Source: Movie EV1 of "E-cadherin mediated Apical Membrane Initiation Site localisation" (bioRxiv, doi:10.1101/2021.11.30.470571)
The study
The authors grow mouse embryonic stem cells in 3D in Matrigel, a gel of extracellular matrix, as a model of how an initially unpolarised group of cells sets up the site where a lumen will open. They ask what roles cell division and cell-cell adhesion play in placing that site.

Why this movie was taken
It is a basic check of the culture and of the drug treatment. Cells (apparently the ES-E14 line) were left untreated (control) or treated for two hours with mitomycin C, a drug used to block division, then separated into single cells and seeded on Matrigel in differentiation medium. Treated cells were seeded more densely (227 against 14 cells per mm²). Bright-field imaging, no fluorescent marker. Four panels side by side, each a different field: A and B control, C and D mitomycin C. The clock in panel A runs from 00:00 to 24:00 (hours after seeding); 25 frames, so about one per hour. Scale bar 10 µm.

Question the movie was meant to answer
How do the number and arrangement of cells change over the first 24 hours in each condition?

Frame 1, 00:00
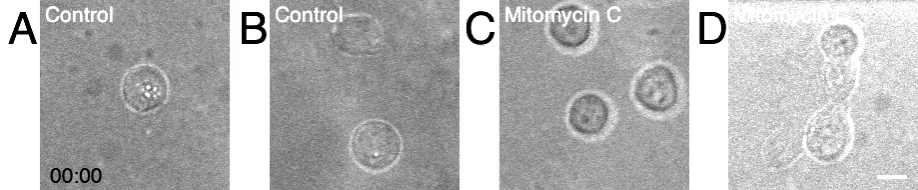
Mouse embryonic stem cells, dissociated into single cells, are starting over in Matrigel, a laminin-rich matrix that they bind through integrins. In such cultures, a cell typically divides every 12-15 hours or so, and E-cadherin holds its daughters together, so a cluster can grow from one founder. Cells can also move, meet and adhere, building a cluster without division. Both routes create the cell-cell contact where, in other work, polarity proteins and later a lumen are placed. Mitomycin C separates the routes: it crosslinks DNA and blocks replication, although a cell already past S phase might still divide once. The denser seeding of treated cells should make encounters likelier.

At the start, the control cells are isolated: one round cell in A, and two in B with open gel between them, the upper one less regular in outline. Their rounding, at about 15 µm across, fits cells that have just lost their neighbours and have not yet spread. The treated cells in C are also round and separate, but those in D already form a touching chain, with a fainter, elongated cell or process beside it. Contact alone does not show adhesion; these cells may have settled together or been incompletely separated. No cell is visibly dividing, and bright-field cannot report polarity.

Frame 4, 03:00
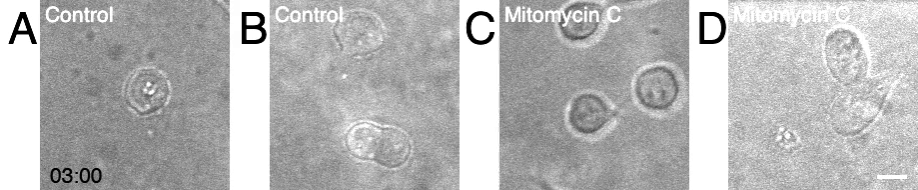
In B, the lower control cell has apparently divided. It was still round at 01:00, had lengthened by 02:00, and by 03:00 is a doublet with a cleft at its waist. No second cell approached, so this looks like late cytokinesis, in which an actomyosin ring would pinch the cell in two along the axis it had stretched. The daughters are in contact from birth, with no need to search for a partner. The cell in A remains single, as expected for an unsynchronised population.

The treated cells in C remain three separate cells, but one now extends a short point toward its neighbour, probably an exploratory, actin-driven protrusion. In D, the upper part of the chain loses its waist between 01:00 and 03:00 and becomes one oval. Either two cells compacted together or a single hourglass-shaped cell rounded up; without a membrane label the two look alike. The lower cell elongates against it. The side cell rounded up, shrank and became granular, probably dying, perhaps from DNA damage or dissociation stress.

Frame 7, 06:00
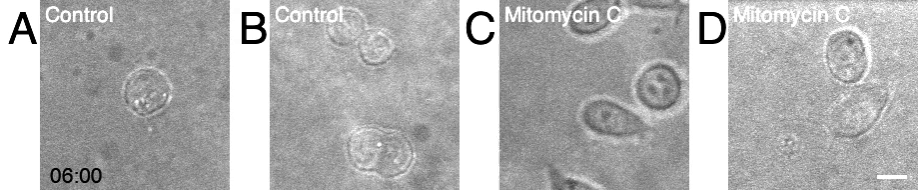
Division now raises the cell number in both control lineages in B. The upper control cell was still irregular at 04:00, became round by 05:00, probably by mitotic rounding as its cortex stiffened, and by 06:00 is two smaller cells joined at a narrow contact. The older pair shows what probably comes next: its daughters stay together and their cleft becomes shallower, consistent with E-cadherin adhesion enlarging the contact, though the junction is unlabelled. The cell in A remains single.

In C, a neighbour is approached by movement instead. The pointed treated cell sends a long process alongside its neighbour by 04:00, then its body follows as the process shortens, so the treatment has not stopped motility. The two bodies remain apart. Other cells edge into the field, and the uppermost cell leans toward one of them. No treated cell divides.

In D, the upper oval is sharply bounded, about 16-17 µm across and without an internal boundary, which favours a single cell but does not exclude two tightly compacted ones. The granular remnant stays in place without recovering, which supports death; it dims only as the cell beside it also blurs, so focus contributes.

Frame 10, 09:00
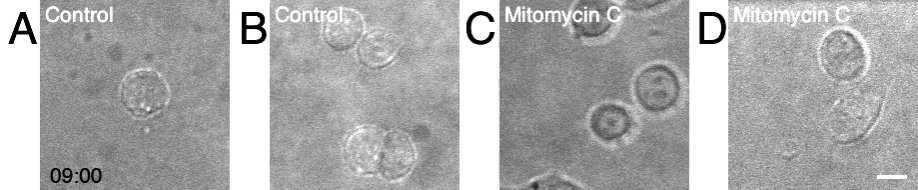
No new division occurs in any field, so this interval is about how cells hold or lose their neighbours. In B, both control sister pairs stay together, but they differ. The older pair keeps a broad contact with a distinct boundary between the cells, while the younger pair, three hours after dividing, are still two rounded cells that meet over a small part of their surface. These sisters are similar in size, and the lower one briefly points away from its sister, probably respreading after mitosis. Birth side by side provides contact, but widening it takes longer in this pair. The cell in A remains single.

In C, the motile treated cell steadily withdraws its process and is round by 09:00, probably through actomyosin contraction. A nucleolus-like spot remains visible in its centre, which argues against mitotic rounding. It now lies close to its neighbour without a clear shared border, so movement has brought the cells near but not yet joined them.

In D, the two treated bodies stay adjacent without dividing. The dead cell's remnant almost vanishes at 07:00-08:00, as the lower cell also blurs, and is faintly visible again at 09:00, so it has probably drifted out of focus rather than been cleared.

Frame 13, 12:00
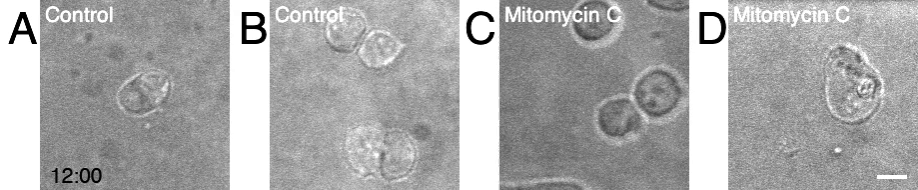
Both routes to a pair are now visible: division in A, movement in C and D. The last single control cell, still round at 10:00, has divided by 11:00 into two daughters with a sharp boundary that already spans most of their width, and by 12:00 they fit within one smooth oval. Contact is therefore broad within an hour or two of birth, probably because adhesion spreads and cortical tension at the junction falls. The younger pair in B reaches a similar stage more slowly: from 10:00 the sisters flatten against each other, and by 12:00 they face each other across a straight double line over well over half their width, about six hours after dividing. The two outlines stay distinct, so bright-field shows close apposition but not how tightly they adhere.

In C, the motile treated cell extends toward its neighbour again and now meets it at a contact about 5-6 µm wide, less than half a cell's width, without division. In D, the two treated bodies draw together by 11:00, then abruptly share one compact outline by 12:00. Adhesion and compaction are likely, though stacking in depth could contribute. The round, granular body at their side may be a vacuole, a dying fragment or an internalised remnant; bright-field cannot identify it as a lumen.

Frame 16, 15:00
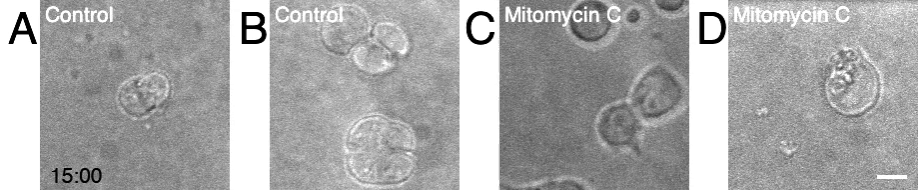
Control cells enter a second round of division, so each cluster in B grows from within. The younger pair becomes three cells by 15:00, when its lower daughter splits about nine hours after birth. Its sister, which looks at least as large, has not divided, so their cycles have drifted apart and size alone does not predict which divides first. In the older pair, the boundary between the sisters blurs at 14:00, and by 15:00 new clefts cut in from opposite sides at right angles to it. Both sisters are probably dividing together, about 12 hours after their own birth, making four cells; simple rotation of a pair would not easily explain the enlarged cluster. The pair in A stays together, undivided.

In C, the contact between the treated cells widens slowly, to about 7 µm or roughly half a cell's width, while one extends a short point away from its partner; visible nucleoli suggest interphase. In D, the compact outline persists, but the round body disperses and coarse granules gather at one side. That argues against a stable lumen and may mean vacuolation or damage.

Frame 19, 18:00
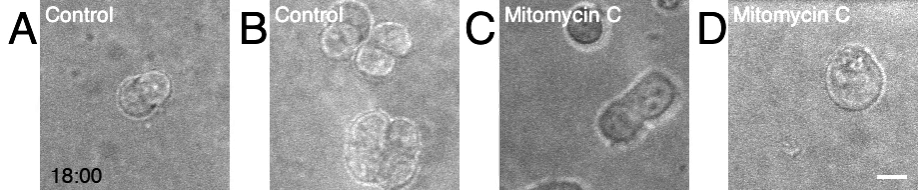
The treated pair in C now adheres broadly without dividing, the clearest sign so far that mitomycin C leaves adhesion intact. The contact, still a neck about 8 µm wide at 16:00, reaches about 10.5 µm by 17:00 and 11 µm by 18:00, when the cells share one capsule-shaped outline. This is the fastest step in a gradual widening. Cadherin adhesion probably spread as cortical tension at the contact fell. Nucleolus-like spots remain in both cells, so this is not late cytokinesis. The uppermost treated cell in C, separate from the pair, shrinks abruptly from about 14 to 12 µm across between 17:00 and 18:00, perhaps an early sign of stress or death.

In B, the delayed sister in the upper cluster divides between 16:00 and 17:00, about two hours after the other, making four cells. One daughter partly overlaps its sister, so the division was probably tilted in depth. The older cluster loses its sharp clefts by 16:00 as its cells compact, then an indentation reappears by 18:00, suggesting continued rearrangement; overlap prevents a secure count.

The pair in A is unchanged. In D, granules become sparser within an intact round outline, which weakens the case for progressive damage.

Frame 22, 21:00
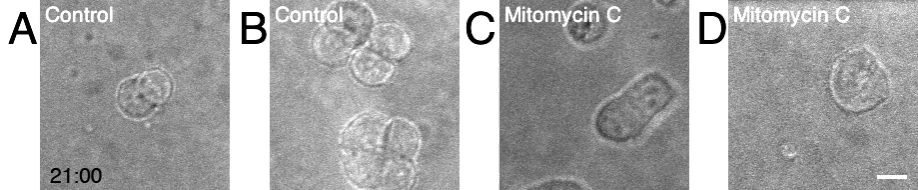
No new division is evident in any field, and the cells mainly remodel contacts they already have. In B, the right-hand pair of the upper control cluster flattens together: the notch between them at 18:00 gives way to a broad, nearly straight boundary by 21:00. This fits spreading adhesion after cytokinesis, with the cluster still at four cells. In the older cluster, crossing boundaries at 19:00-20:00 make four cells more likely, although the left-hand division remains unclear. The pair in A stays together, undivided about ten hours after birth.

In C, the treated pair loses most of its remaining waist, while a boundary across its middle at 20:00 argues for two adhering cells rather than fusion. The uppermost cell, which had shrunk by 18:00, becomes coarsely mottled with dark clumps from 19:00 and stays so through 21:00. The pair in the same field keeps sharp nucleolus-like spots, so a focus change is unlikely; the cell is probably dying, perhaps from DNA damage, though no death marker is present. In D, the rounded outline lengthens and then develops a blunt corner as granules disperse. The cortex is therefore still active, but without an internal boundary the cell count remains uncertain.

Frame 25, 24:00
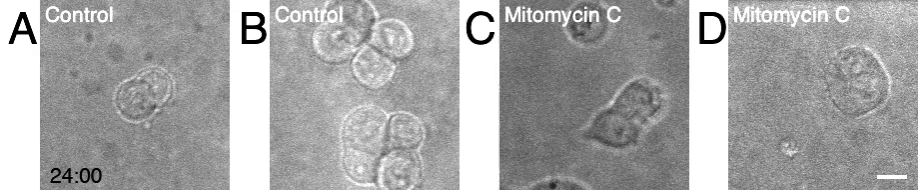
By 24:00, the control cells in B have built two groups of four from two founders. In the older cluster, the left-hand boundary that was uncertain becomes clear: a notch at 23:00 marks two left-hand cells beside the two on the right, confirming that both sisters divided. The upper four keep meeting around a common centre with their outer sides still lobed, so they are held together but not smoothly compacted. A remains a pair 13 hours after birth, so growth is uneven.

The treated cells in C abruptly change after staying capsule-shaped through 23:00. A point forms at one end, then by 24:00 the pair is shorter, angular and ragged, and an indentation reappears at its waist. The cells remain joined over about 11-12 µm, much as at 18:00, so they have contracted without separating. Nucleolus-like spots and the absence of mitotic rounding argue against division. Strong contraction is likely; early damage-induced death is also possible, all the more because the uppermost cell in this field stays mottled, but one frame cannot decide.

D keeps one rounded outline without an internal boundary, so its cell count stays unresolved. No treated cell visibly divided over the movie.

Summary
Mouse embryonic stem cells in Matrigel formed contacts by two routes. In controls, division supplied the neighbours. In B, one founder divided by 03:00 and the other by 06:00; the founder in A divided by 11:00. Daughters stayed together, probably through E-cadherin (unlabelled). A second round in B, from 15:00 to 17:00, gave two four-cell groups, with the count in the older group secure only at 23:00-24:00. A stayed a pair.

Mitomycin C-treated cells moved and adhered without visible division. In C, a motile cell extended and withdrew a process, met its neighbour at 11:00-12:00, and joined it over a contact that widened from about 6 µm at 12:00 to 11 µm at 18:00, probably as adhesion spread and cortical tension at the contact fell. The pair contracted and turned ragged by 24:00 but stayed broadly joined; this may be strong contraction or early death. Another cell in C shrank at 18:00 and stayed mottled from 19:00, probably dying. In D, one cell apparently died early, leaving a remnant that persisted to 24:00, and two other bodies came to share one outline by 12:00. Cells in both conditions kept remodelling. Bright-field does not report polarity, and no lumen could be identified.

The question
Control cells increased by division: three founders became ten cells, arranged as one pair and two four-cell groups (compare 00:00, 06:00, 12:00, 18:00 and 24:00). No incoming cell was seen joining a control cluster. Treated cells did not visibly divide; two separate cells in C became an adhering pair (12:00, 18:00), and the two touching bodies left in D drew into one outline.

The movie answers this partly. The contrast between growth from within and assembly by meeting is clear in these fields. Two fields per condition cannot give rates, D's cell count is unresolved, cells enter or leave focus, and denser seeding makes treated encounters likelier whatever the drug does.

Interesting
1. Sister cells fell out of step. In B's upper pair, the lower daughter divided about nine hours after birth, two hours before its sister, although that sister looked at least as large; A's pair stayed undivided for 13 hours. In other mouse ES cultures, sisters' cycle lengths are strongly correlated and the cycle shortens early in differentiation [PMC6541595]. Unequal inheritance of cell-cycle regulators could explain the drift. The timing difference is fairly certain, the cause a guess. FUCCI reporters with volume tracking in many sister pairs would test it.

2. Contacts widened at different speeds: A's sisters were broadly joined within an hour or two of birth, B's younger pair flattened together only five to six hours after dividing, and C's treated pair widened gradually over about 12 hours, fastest between 16:00 and 17:00. This might reflect how quickly cortical tension falls or E-cadherin engages. I am fairly sure of the pattern in these few pairs, not of the cause. Imaging labelled E-cadherin and myosin, with myosin inhibition or cadherin blocking, would test it.

3. D's two bodies came to share one outline lacking an internal boundary. Compaction, stacking in depth, engulfment or fusion are possible; confidence in any one is low. Confocal imaging of mixed cells carrying two membrane colours and a nuclear marker would distinguish them.

